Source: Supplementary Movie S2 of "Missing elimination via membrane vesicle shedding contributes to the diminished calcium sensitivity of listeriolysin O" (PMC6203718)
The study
The authors expose primary mixed mouse glial cultures (astrocytes and microglia from newborn C57BL/6 mice) to two bacterial pore-forming toxins, pneumolysin (PLY) and listeriolysin O (LLO), and compare how the cells and their membranes respond at different extracellular calcium concentrations.

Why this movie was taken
It belongs to a set of four covering each toxin with and without calcium. The text cites S2 for 2 HU/ml PLY in calcium-free buffer (0 mM Ca2+); the frames carry no label, so the condition is taken from that citation. Membranes are stained with CellMask Deep Red (shown in grey; brighter means more membrane dye) and imaged live by confocal microscopy with a 63x objective. Single panel, apparently a side view (z-plane reconstruction) like those in the related figure, where the analysed field is 60 × 10 µm; the movie's own scale is not stated. 20 frames; frame interval and the moment of toxin addition are not given (the related figure shows 0 and 5 min after toxin).

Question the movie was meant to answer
Does the labelled membrane of glial cells change after pneumolysin when extracellular calcium is absent, and if so how, when and where?

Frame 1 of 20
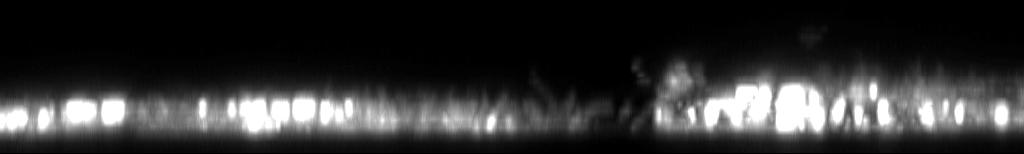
This is a layer of newborn mouse astrocytes and microglia seen from the side, with the plasma membrane as the barrier under test. Astrocytes normally spread into thin sheets, while microglia sit among or on top of them. CellMask inserts into the outer membrane and, over time, enters the cell with endocytosed membrane.

Pneumolysin binds membrane cholesterol and assembles into large ring-shaped pores. In other cells, the calcium that leaks in through such pores triggers repair, by annexin clamping, ESCRT-driven shedding of damaged membrane and lysosome exocytosis. Pneumolysin does not need calcium to form pores, so calcium-free buffer asks what the membrane does when that alarm is missing.

At this point the cells form a low, largely continuous layer, interrupted by a dim stretch that is probably a thin or cell-free gap. Dye-rich compartments lie within the layer as discrete bodies, probably endocytic or perinuclear membrane, though saturation merges neighbours and hides their internal structure. The thicker region beside the gap may be a cell body or overlapping cells. Faint strands and a granular tuft rise there, perhaps processes, ruffles or shed membrane. Because the time of toxin addition is unknown, these cannot be attributed to pneumolysin; they serve as the baseline.

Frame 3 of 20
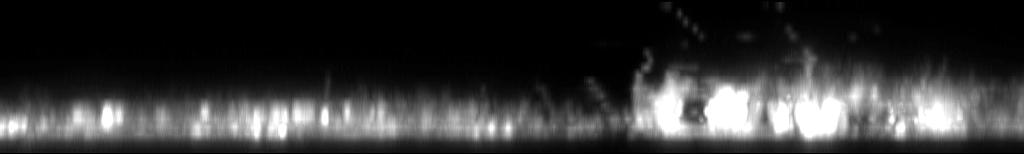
The taller cell beside the gap is actively rearranging its membrane, while the flat glial sheet keeps its height. A veil of membrane first reaches over the gap, then partly draws back into a steep edge, as a ruffling, motile cell would do. That behaviour fits a microglial cell, but nothing here identifies the cell type.

Behind this edge, the separate dye-rich bodies give way to fewer, larger masses around a dark, dye-excluding space, possibly a vacuole. Membrane may be gathering by endocytosis, folding or contraction, or cell parts may be moving through the viewed plane. In the flat sheet, many discrete bodies dim as the tall cell brightens, so uniform bleaching alone cannot explain the change.

More membrane material now stands above the tall cell. The beaded diagonal tracks may be single moving strands or particles caught at successive focal depths. They could be waving processes or shed vesicles, but with toxin timing unknown, pneumolysin damage is only one possible cause.

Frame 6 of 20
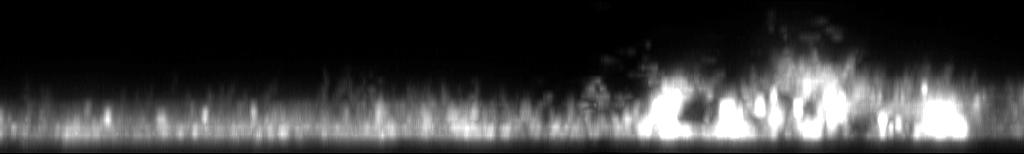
The tall cell keeps reorganising its membrane, and dye-free spaces are now opening inside it. The dark space behind its edge stays in place and widens, which strengthens the vacuole reading, although a nucleus shifting into view could look the same. Farther in, a solid dye-rich mass breaks up and then appears as a rim around a second dark core, while the neighbouring mass narrows and smaller bodies separate beside it. Folding ruffles or large fluid-filled endosomes could do this; swelling after pore formation is also possible, but toxin timing is unknown.

The upper veil rises and is then remodelled, so this surface remains mobile. Particles above it change position without clearly accumulating, so lasting shedding is not shown. Dim membrane from the flat sheet's side now fills the gap, with a granular tuft above it.

The flat sheet responds too: fine upright projections, almost absent at the start, now rise from much of its upper surface, probably filopodia or membrane tubules. Far from the gap its discrete bodies fade into a more even signal, suggesting dye redistribution, possibly with bleaching, while the part beside the gap brightens and thickens slightly. It shows no visible collapse or blebbing.

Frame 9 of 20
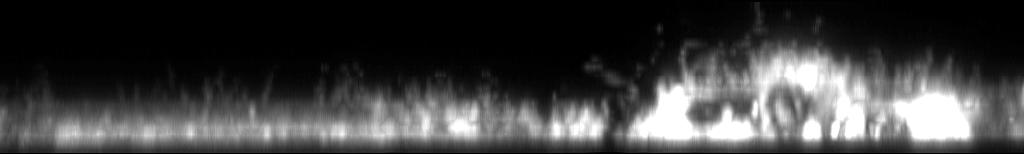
The tall cell is lifting its upper membrane into an arch, gaining roughly a quarter in height, and thinning the dye-rich masses below, so a solid-looking body is becoming a chambered one. The veil spreads toward the gap until it roofs the dark space behind the leading edge. Earlier I favoured a stable vacuole there, but the space nearly fills with membrane before reopening wider, so it may instead be fluid trapped under a moving fold. Deeper in, a dye-poor ring now surrounds a membrane-bearing core, which could be a large endosome with contents, a curled ruffle or a nucleus entering the plane. Swelling through pneumolysin pores remains possible.

At the gap, the membrane that had filled it separates, leaving a narrow cleft that persists and widens slightly, while the sheet's margin brightens beside it. This probably reflects edge retraction or lost contact; calcium-free buffer can weaken cadherin adhesion without any toxin. Farther away, the sheet's discrete bodies continue to fade and its main layer keeps its height, but the fine projections on its surface grow longer and more distinct, so membrane is being rearranged there as well.

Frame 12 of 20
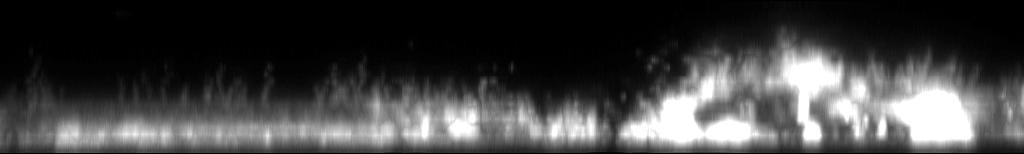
The tall cell is merging its dye-poor chambers under a mobile membrane roof. The partition between the two spaces thins and is reduced to a low stub, while the membrane core of the deeper chamber fades, leaving one broad cavity. A lasting nucleus or stable endosomal cargo now fits that core less well than a curled fold or a structure leaving the plane. The cavity could be fused fluid-filled vacuoles or space beneath an arched ruffle; swelling through pneumolysin pores remains possible. A bright strut appears only at the end, linking the roof to a rounded dye-rich body that was already at the base, so its persistence is untested.

Above the leading edge, membrane rises as a loose tuft, condenses, then settles into a slope, which favours ruffling over steady shedding. The cell also extends a low foot toward the sheet, narrowing the cleft, so the earlier widening was not progressive detachment.

The flat sheet shows no blebbing, but it is not inert. Its projections keep lengthening and now hold nearly fixed positions, as rooted processes would, and the part beside the cleft continues to brighten and thicken. The response is strongest in the tall cell, not confined to it.

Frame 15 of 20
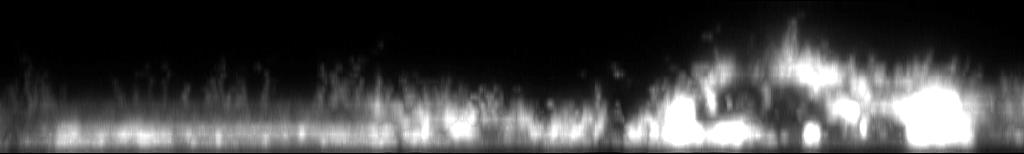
The tall cell keeps opening its dye-poor interior, but its partitions are short-lived. The strut linking roof to base is already failing in the next frame: it thins to a detached spindle and is then lost, while the rounded, dye-rich body it stood on stays at the base, as it did before the strut formed. The cavity now extends deeper into the cell. Membrane tethers can thin and snap like this, though a fold sliding out of the plane would look similar.

Meanwhile a new septum descends between the two chambers and then fades, and membrane hangs down behind the leading edge around another dark core. My earlier reading of lasting fusion into one cavity was therefore too strong. This turnover favours moving folds over a few stable vacuoles; in macrophages, constitutive macropinocytosis needs extracellular calcium (PMC4823870), which also makes large macropinosomes somewhat less likely here, although the growth-factor-induced kind does not need it.

The roof thins while a tuft stays raised at its crest. Flimsy processes come and go at the cleft. The flat sheet remains attached and free of visible blebs, with its projections still rooted in place.

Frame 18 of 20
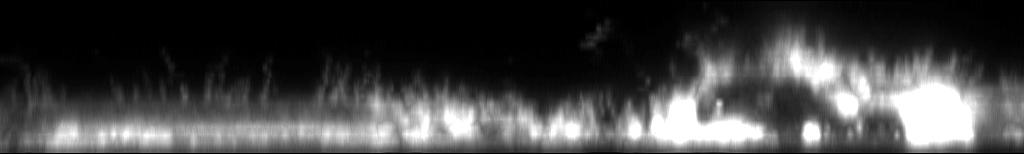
The tall cell clears most of the membrane hanging inside its cavity, and the broad dye-poor space then persists. The curtain behind the leading edge is lost abruptly; a spindle-like fold briefly reappears there and shrinks to a small remnant. Deeper in, the mass beneath the roof becomes rounder while the slender body beside it steadily fades, perhaps by retracting, merging or leaving the plane. Small folds still turn over quickly, but the cavity itself is more durable than I suggested last time. It could be a large vacuole or a sheltered space under an arched cell; the roof does not rise, so progressive swelling is not evident.

The cell's foot advances slightly, and membrane, including a compact dye-rich body, partly refills the cleft, arguing against progressive detachment. Loose material above the cleft changes shape and position; it may be a waving process or shed vesicles, but no lasting accumulation is seen. The flat sheet remains intact, without visible blebbing.

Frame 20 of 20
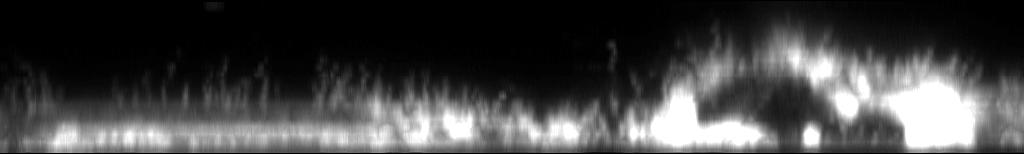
The tall cell finishes clearing its cavity while its outer edge keeps ruffling. The fold remnant shrinks into the basal membrane and is gone by the end, and small dye-rich bodies near the cavity floor fade, perhaps by retracting, fusing or leaving the plane. The cavity keeps its height to within about a tenth but grows darker, which speaks against rapid ongoing swelling, whether the space is a vacuole, a shelter under the cell or a dye-excluding nucleus. At the leading edge, membrane rises toward the roof as a loose veil.

The loose tuft above the cleft is lost, and a slender beaded strand then stands there, probably a waving process, though drifting shed material is possible. The flat sheet keeps its height and rooted projections.

Across the movie, the strongest remodelling is in the tall cell, but the sheet also gained projections along much of its length and thickened beside the gap. Widespread blebbing and lasting accumulation of shed material are absent. That fits a weak shedding response without calcium, but pores and tiny vesicles would be invisible here, and only the calcium-containing comparison can test calcium's role.

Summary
Glial cells rely on their plasma membrane as a barrier. Pneumolysin perforates it by binding cholesterol; in other cells, calcium entering through the pores triggers repair and shedding (PMC9074694). Here that signal should be largely absent. Times are frame numbers, since the interval is unknown.

At frame 1 the layer is low, with discrete dye-rich bodies, a dim gap and almost no surface projections on the flat sheet. By frame 6 the bodies in the far sheet have mostly given way to an even signal, fine projections have begun to rise from it, dim membrane occupies the gap, and the cell beside it is taller and brighter, with dark spaces inside. Its roof rises most between frames 6 and 9, when a cleft opens at its edge, and by frame 12 it arches over a broad cavity, about 1.7 times its starting height. The projections lengthen and hold their positions, and the sheet beside the gap thickens by about two fifths, while the far sheet's main layer does not. Between frames 12 and 20 internal folds and struts disappear and the cavity clears and darkens, while the roof gains only about a tenth. The layer stays attached.

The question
Partly. The labelled membrane does change without calcium. Between frames 1 and 6 dye redistributes in the sheet, projections appear on it and the tall cell enlarges and brightens; by frame 12 a cavity occupies that cell; by frame 20 it is clear. The strongest change is in the tall cell, but projections and thickening involve the sheet too. I see no large blebs, detachment or lasting build-up of released membrane: at most about 14 loose particles are visible above the layer in any frame. In another movie of the set, by its numbering probably pneumolysin with calcium, the same count rises from none to about 40, so such particles would have been visible here. That supports weaker shedding, but its condition is not confirmed, the fields differ, and smaller vesicles could be missed. The movie cannot show that pneumolysin caused these changes, because toxin timing and an untreated control are missing.

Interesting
First, the flat sheet gains beaded projections from about frame 3 that lengthen and persist to frame 20. They could be filopodia, retraction fibres or membrane tubules carrying vesicles. I am confident they appear, but unsure what they are, since axial blur stretches small objects. Actin labelling, electron microscopy and toxin-free controls would help.

Second, total dye signal rises by about 40% here, mainly in the tall cell and the sheet near it, whereas it falls by about half in the other three movies. Pores might let CellMask reach internal membranes in vulnerable cells; in glial cultures given 2 HU/ml pneumolysin, about 80% of lysed cells looked like microglia (PMC11209487). Folding or movement into the plane could look similar, and saturation hides part of the change. Confidence in the cause is low. Propidium iodide with microglial and astrocyte markers would test permeability and cell type.

Third, the cavity outlasts its partitions. It may be a vacuole, fluid beneath an arched cell, or partly a nucleus, which also excludes the dye and would stand out as surrounding membranes brighten, though the changing partitions argue against a nucleus alone. Another movie of the set contains a smooth dye-free dome from its first frame, so such a space need not be specific to this condition. I am confident that it persists, not of its identity. Full three-dimensional stacks with a nuclear stain and extracellular dextran would separate these.

